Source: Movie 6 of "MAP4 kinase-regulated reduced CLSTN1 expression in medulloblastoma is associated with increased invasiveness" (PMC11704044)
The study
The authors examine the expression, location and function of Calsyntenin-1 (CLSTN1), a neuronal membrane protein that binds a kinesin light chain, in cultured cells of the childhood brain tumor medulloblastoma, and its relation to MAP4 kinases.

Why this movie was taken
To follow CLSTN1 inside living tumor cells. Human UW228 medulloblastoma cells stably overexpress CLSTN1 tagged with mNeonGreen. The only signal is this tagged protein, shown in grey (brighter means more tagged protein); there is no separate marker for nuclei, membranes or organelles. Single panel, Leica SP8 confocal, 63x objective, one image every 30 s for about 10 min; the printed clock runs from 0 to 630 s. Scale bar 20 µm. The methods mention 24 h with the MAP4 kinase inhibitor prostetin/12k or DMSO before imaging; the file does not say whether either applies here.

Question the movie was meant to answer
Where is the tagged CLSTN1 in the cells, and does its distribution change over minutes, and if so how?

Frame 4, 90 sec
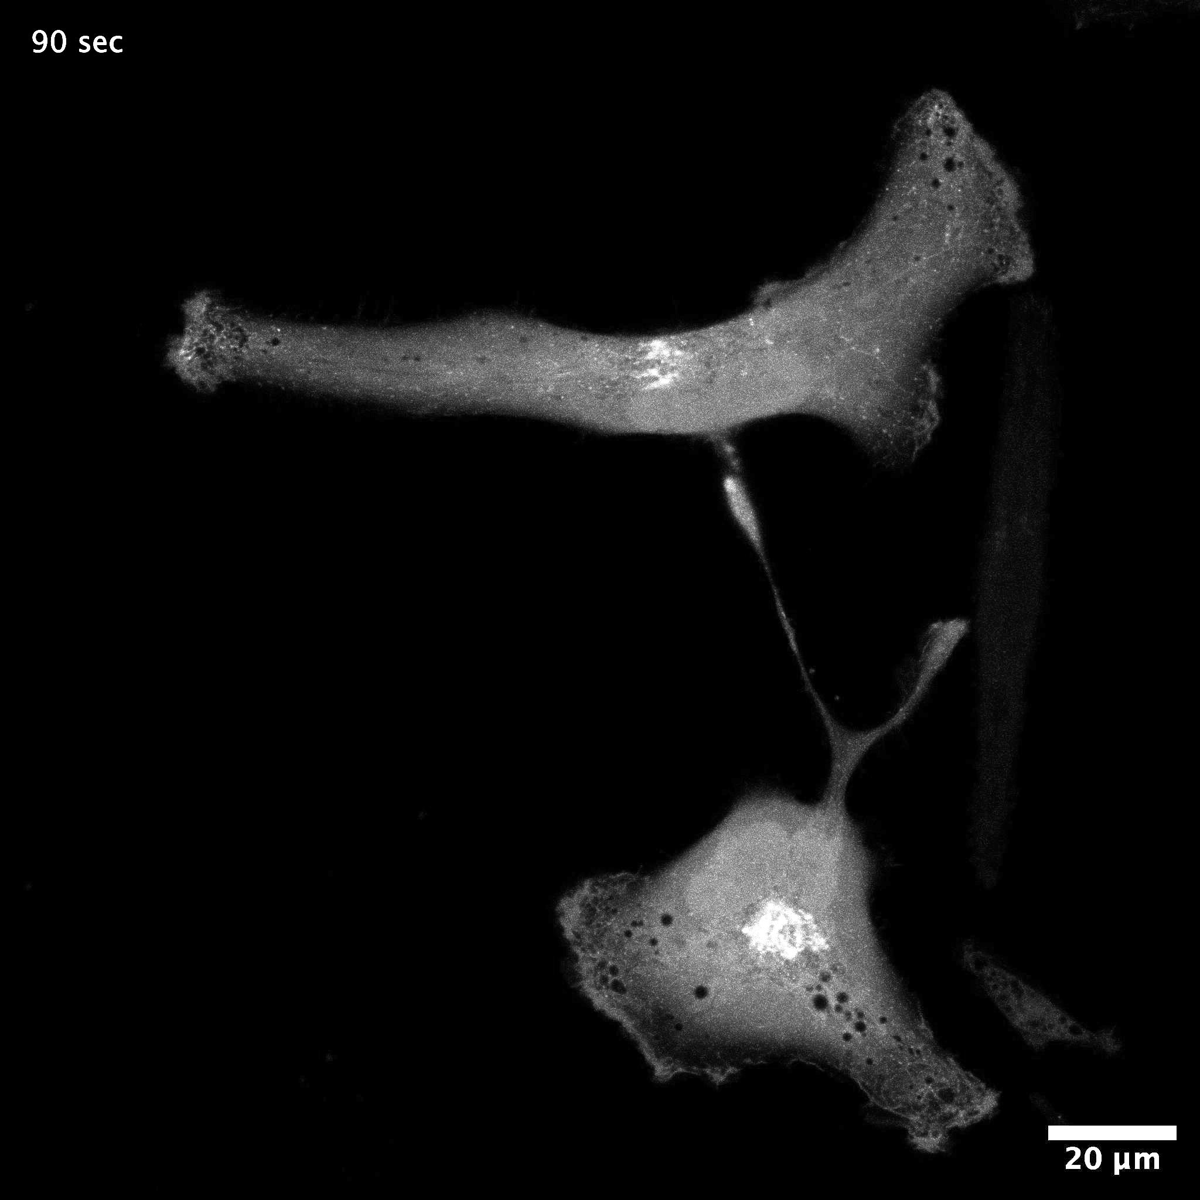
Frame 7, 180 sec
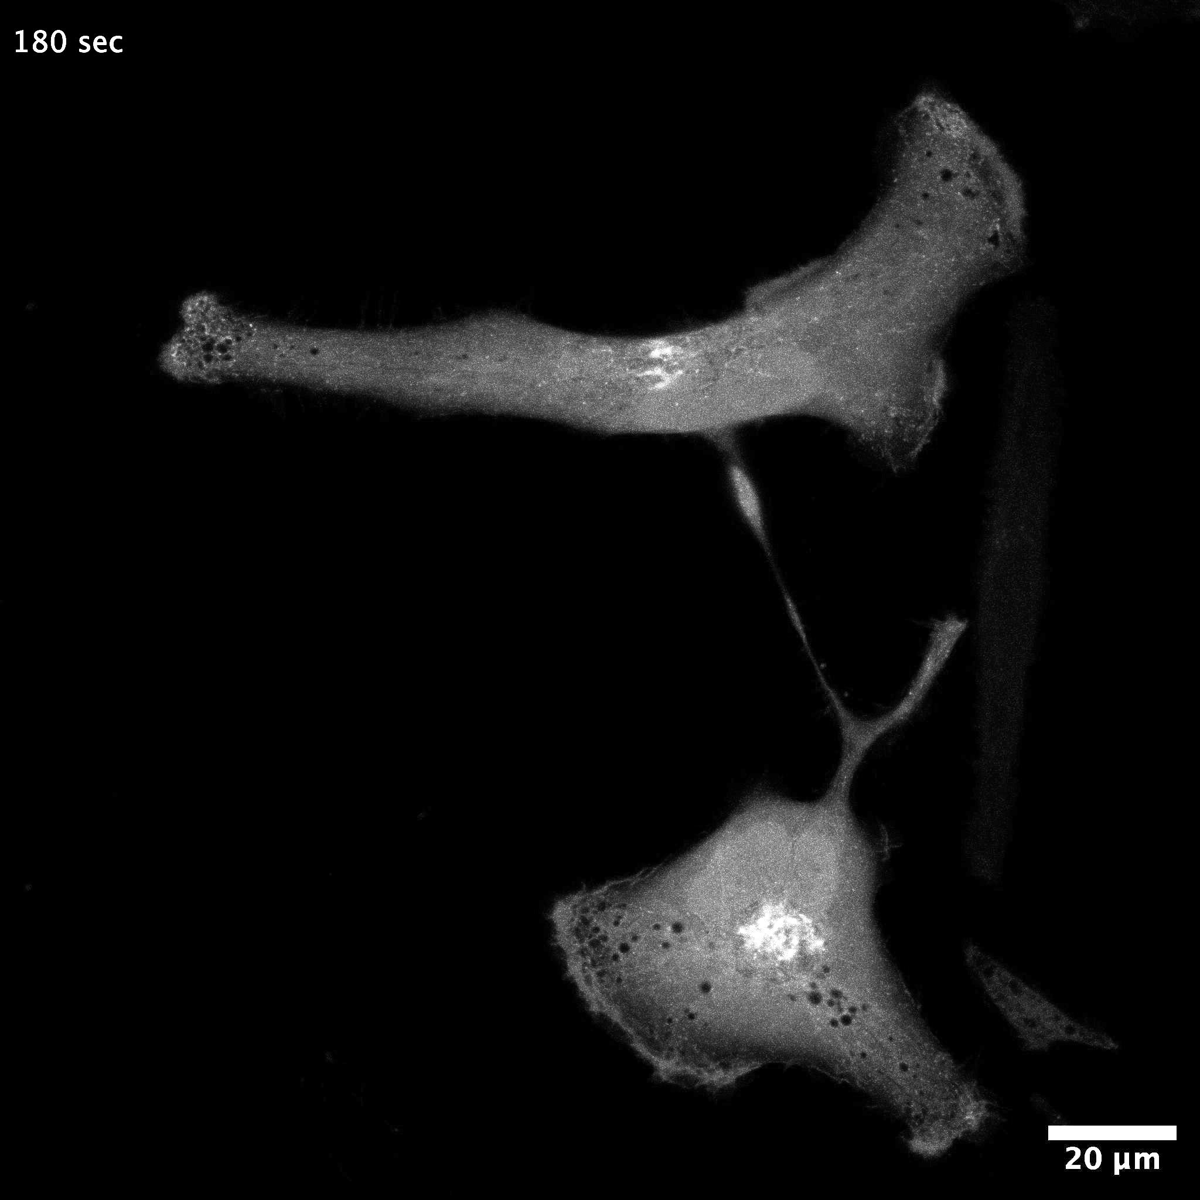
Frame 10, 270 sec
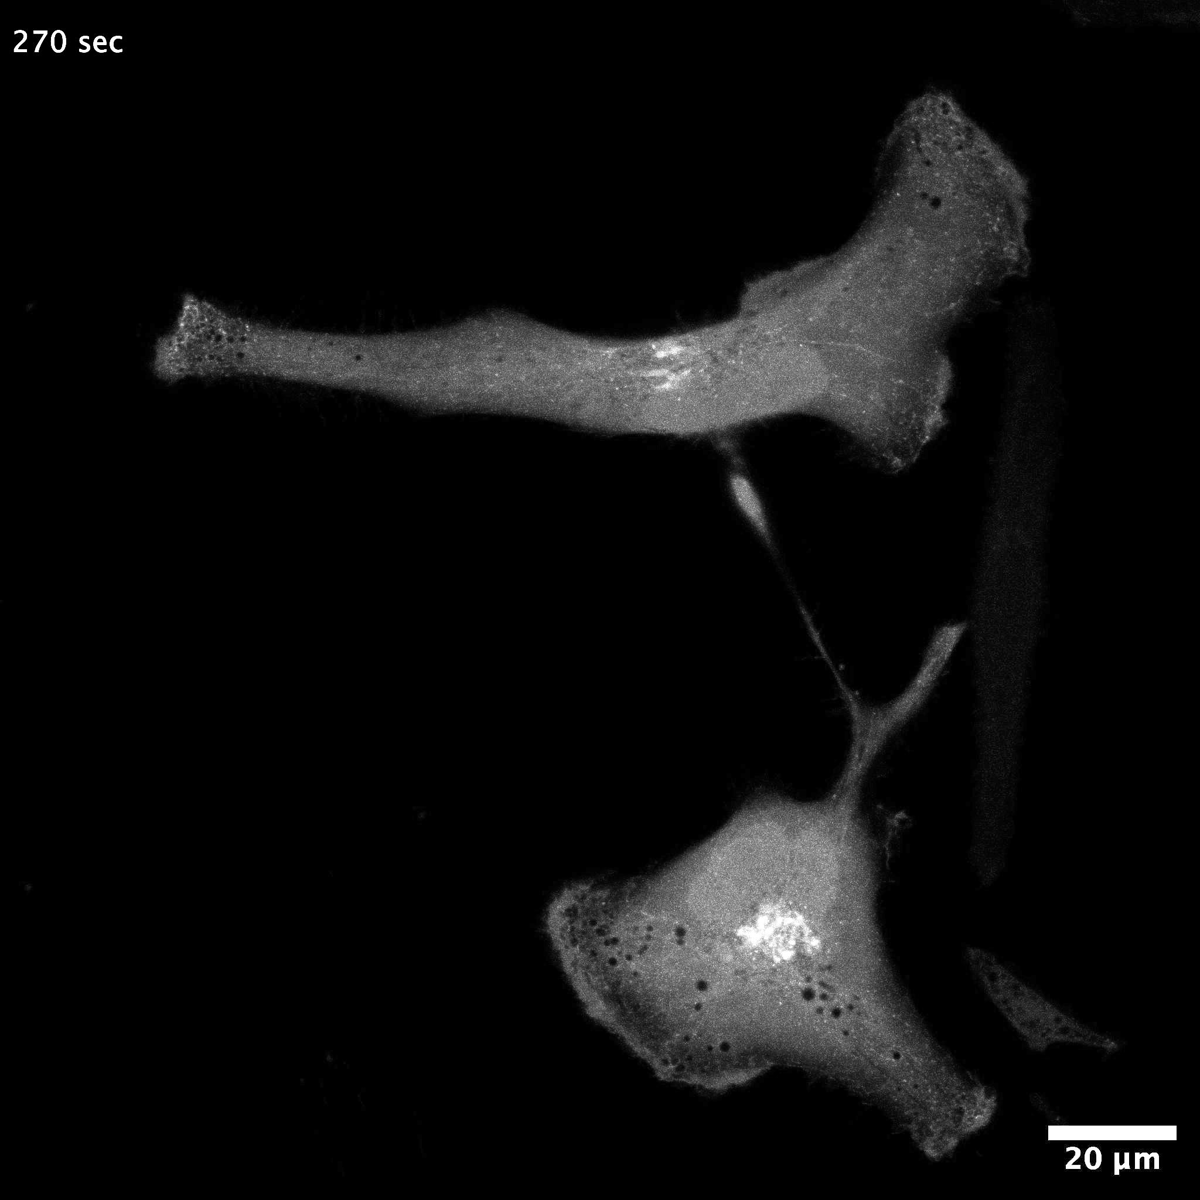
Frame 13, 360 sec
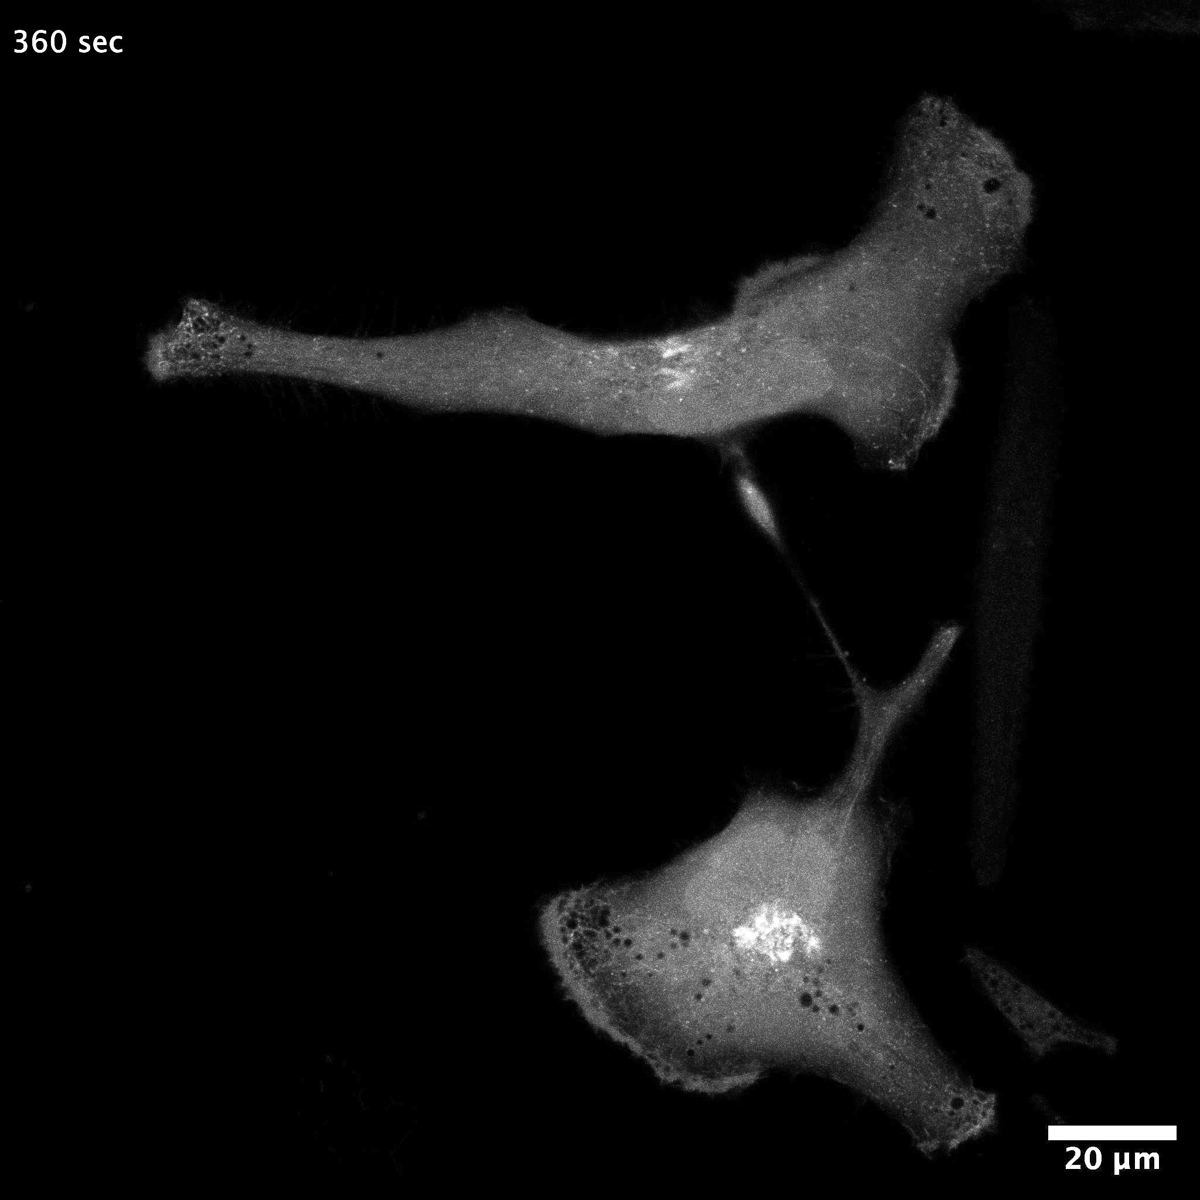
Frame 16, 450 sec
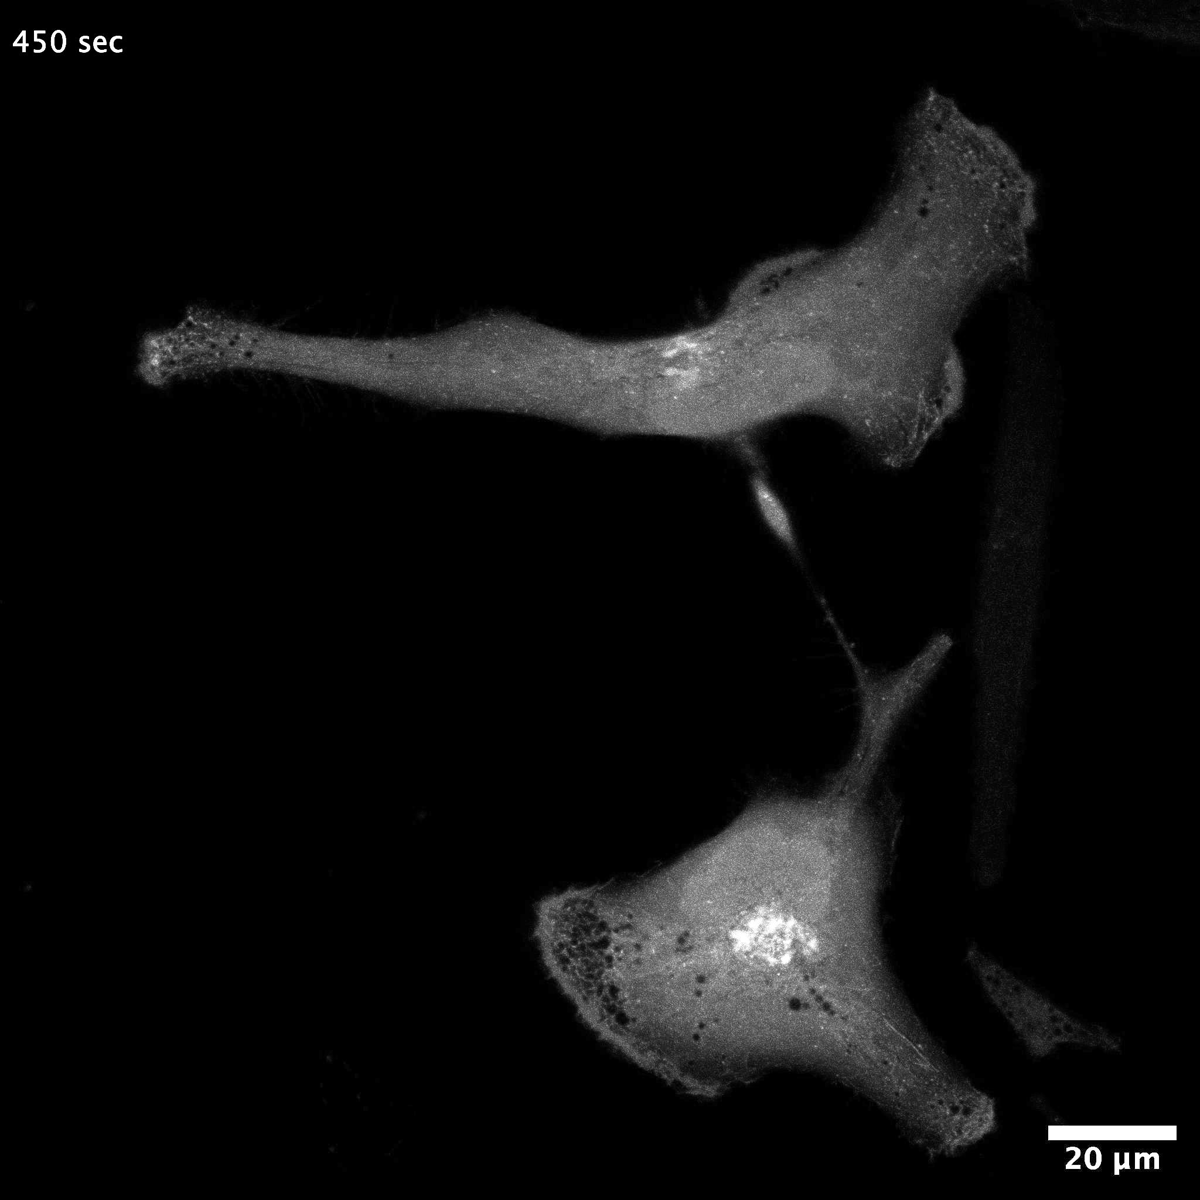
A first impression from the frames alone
The intercellular strand is shortened from both ends, losing roughly half its length while staying straight. Seen: the thin segment between swelling and fork spans roughly 30 µm or more near 90 s and about 15 µm by 630 s (estimated from the contact sheets). First the fork climbs toward the swelling; later the swelling slides toward the fork. The strand stays straight and thin throughout. Inference: a passive strand whose ends approach should go slack, so it is probably under tension, with its membrane and cytoplasm taken into trunk and swelling. The notes describe each end's motion but not this net loss of strand. It could be active contraction, or tension-driven draining as when membrane tubes coarsen.

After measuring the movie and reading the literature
Thin strand between tumor cells shortens while straight
In the one example seen, a thread joining two brain-tumor cells loses about half of its thin part in nine minutes without sagging, first as one cell's forked tail moves up it and then as a swelling on it lengthens and slides down, which is what an ordinary taut cell tether would do.

The tests of cause come first, because they are missing: nobody cut the strand, blocked myosin or took z-stacks. Tension is inferred here, from one strand in one movie (1 of 1), and none of the five other files opened offers a second case.

What is seen is solid. A thin strand joins two medulloblastoma cells, from a fork on the lower cell's tail to a spindle-shaped swelling near the upper cell. The thin part falls from 30.6 to 14.4 µm between frames 4 and 22, and every endpoint threshold gives a large loss (ratio 0.37-0.53). Its bow never exceeds 0.7 µm. The same fit detects the curved fork arm (0.8-1.4 µm) and an artificial slack of 0.25 µm, so the lack of in-plane sag is a real negative. Slack in z is untested. Drift is negligible.

The loss has two phases. Until frame 17 the fork advances and the swelling end has no net movement; the whole connection goes from 50 to 40 µm. Then the connection holds at 40 µm and the swelling takes the remaining 7.4 µm. 'Half' therefore describes only the thin part; the connection shortens by a fifth. Focus weakens the second phase: each refocus shifts the swelling end by 13-16 px, and 1.5 of the 7.4 µm spans one. Still, 3.4 µm is lost over frames 20-22, which contain no jump.

Why does the fork move? It first travels 25° from the direction of its other arm's tip and 50° from the strand, while that arm shortens from 25 to 8 µm; as the tip withdraws, the fork reverses. That fits a junction pulled three ways in a retracting tail. Against it, the arm was bowed early on, its tip was receding from about frame 12 while the fork still rose, and the trunk's width did not grow steadily. Side fibres suggest some substrate contact. Contraction of the strand in phase 1, or draining by surface tension, is less likely but not excluded. Flow of membrane into trunk or swelling cannot be judged from focus-dependent brightness.

Fig. 4A of the source, inset c, shows this fork as the trailing edge and mentions only vesicles; the file is thus probably Movie 1. The passages and figures opened do not describe shortening.

The nearest paper opened, on glioblastoma nanotubes, already describes straight connections that shrink and expand as cells move, junctions and moving gondolas. Nanotube elasticity and tension-driven junction movement in axons are also known. What remains is the order of events in one strand. It is a real but ordinary example.

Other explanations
1. Active contraction of the strand itself, 0.12. For: it shortens without slack; contraction in phase 1 is not excluded. Against: in phase 2 the whole connection keeps its length while the thin part loses 7.4 µm. No actin/myosin marker.
2. Surface-tension draining or zippering as the main drive, 0.15. For: fork climbs, swelling enlarges, strand flux falls from about 400 to 220 at rows 615-645. Against: the fork first moves nearer to the arm direction than to the strand and then reverses; the flux and swelling area are focus-dependent.
3. Tilt or focus artefact for the whole loss, 0.05. For: two refocus jumps each shift the swelling end 13-16 px and a segment is tilted. Against: the fork is sharp and accounts for phase 1 (10 µm of root-to-fork loss); tilt alone would need about 30 µm of height (geometry); -3.4 µm occurs in frames 20-22 with no refocus jump.
4. Held straight by the substrate, not by tension, 0.03 as the whole account. For: side fibres. Against: the strand swings about 10° and back.
Endpoint definition is not a rival but a limit: phase-2 loss is thin strand replaced by swelling and upper neck.

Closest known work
Nearest, opened in passages: PMC10931022. Nanotubes in living glioblastoma cells appear straight and 'dynamically shrink or expand as the cells move', form triple junctions, and rarely carry large moving 'gondolas' (1 of 197 and 3 of 426 connections). Same: straight tether, shortening, junction, moving bulge. Left as new: only the measured order, fork first and swelling second, in one strand.
PMC9551289, opened in passages: HEK293 nanotubes are elastic, straight at rest, with membrane tension rising with length. Same: tension in a straight tether. Differs: mechanical loading, not this two-ended loss, in the passages read.
PMC5478281, opened in passages: axon zipper junctions move at about 1 µm/min by a tension/adhesion balance and network length falls. Same: moving Y-junction at similar speed. Differs: two axon shafts zippering.
PMC11900186, abstract opening only, not opened: membrane tension shapes branched retraction fibres and can drive bulging at their junctions.

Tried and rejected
Automatic arm-tip detection failed in frames 5, 6, 9, 10 (image corner) and notch detection in frames 21-22 (arm too faint); frames 2, 3 and 6 notch positions scatter too. Those arm lengths were not used. Beads as fixed marks on the strand: rejected, they start off it and are carried sideways. Swelling brightness as a mass balance: rejected, it jumps 53k -> 164k at the 3->4 refocus. The faint right-hand neighbour as drift control gave unstable values late (up to 4.4 px at frame 22) while the sharper small cell stayed within 0.2 px. Attributing the full frame 1-22 change to biology: rejected, because 3.5 µm disappears at the 3->4 refocus.

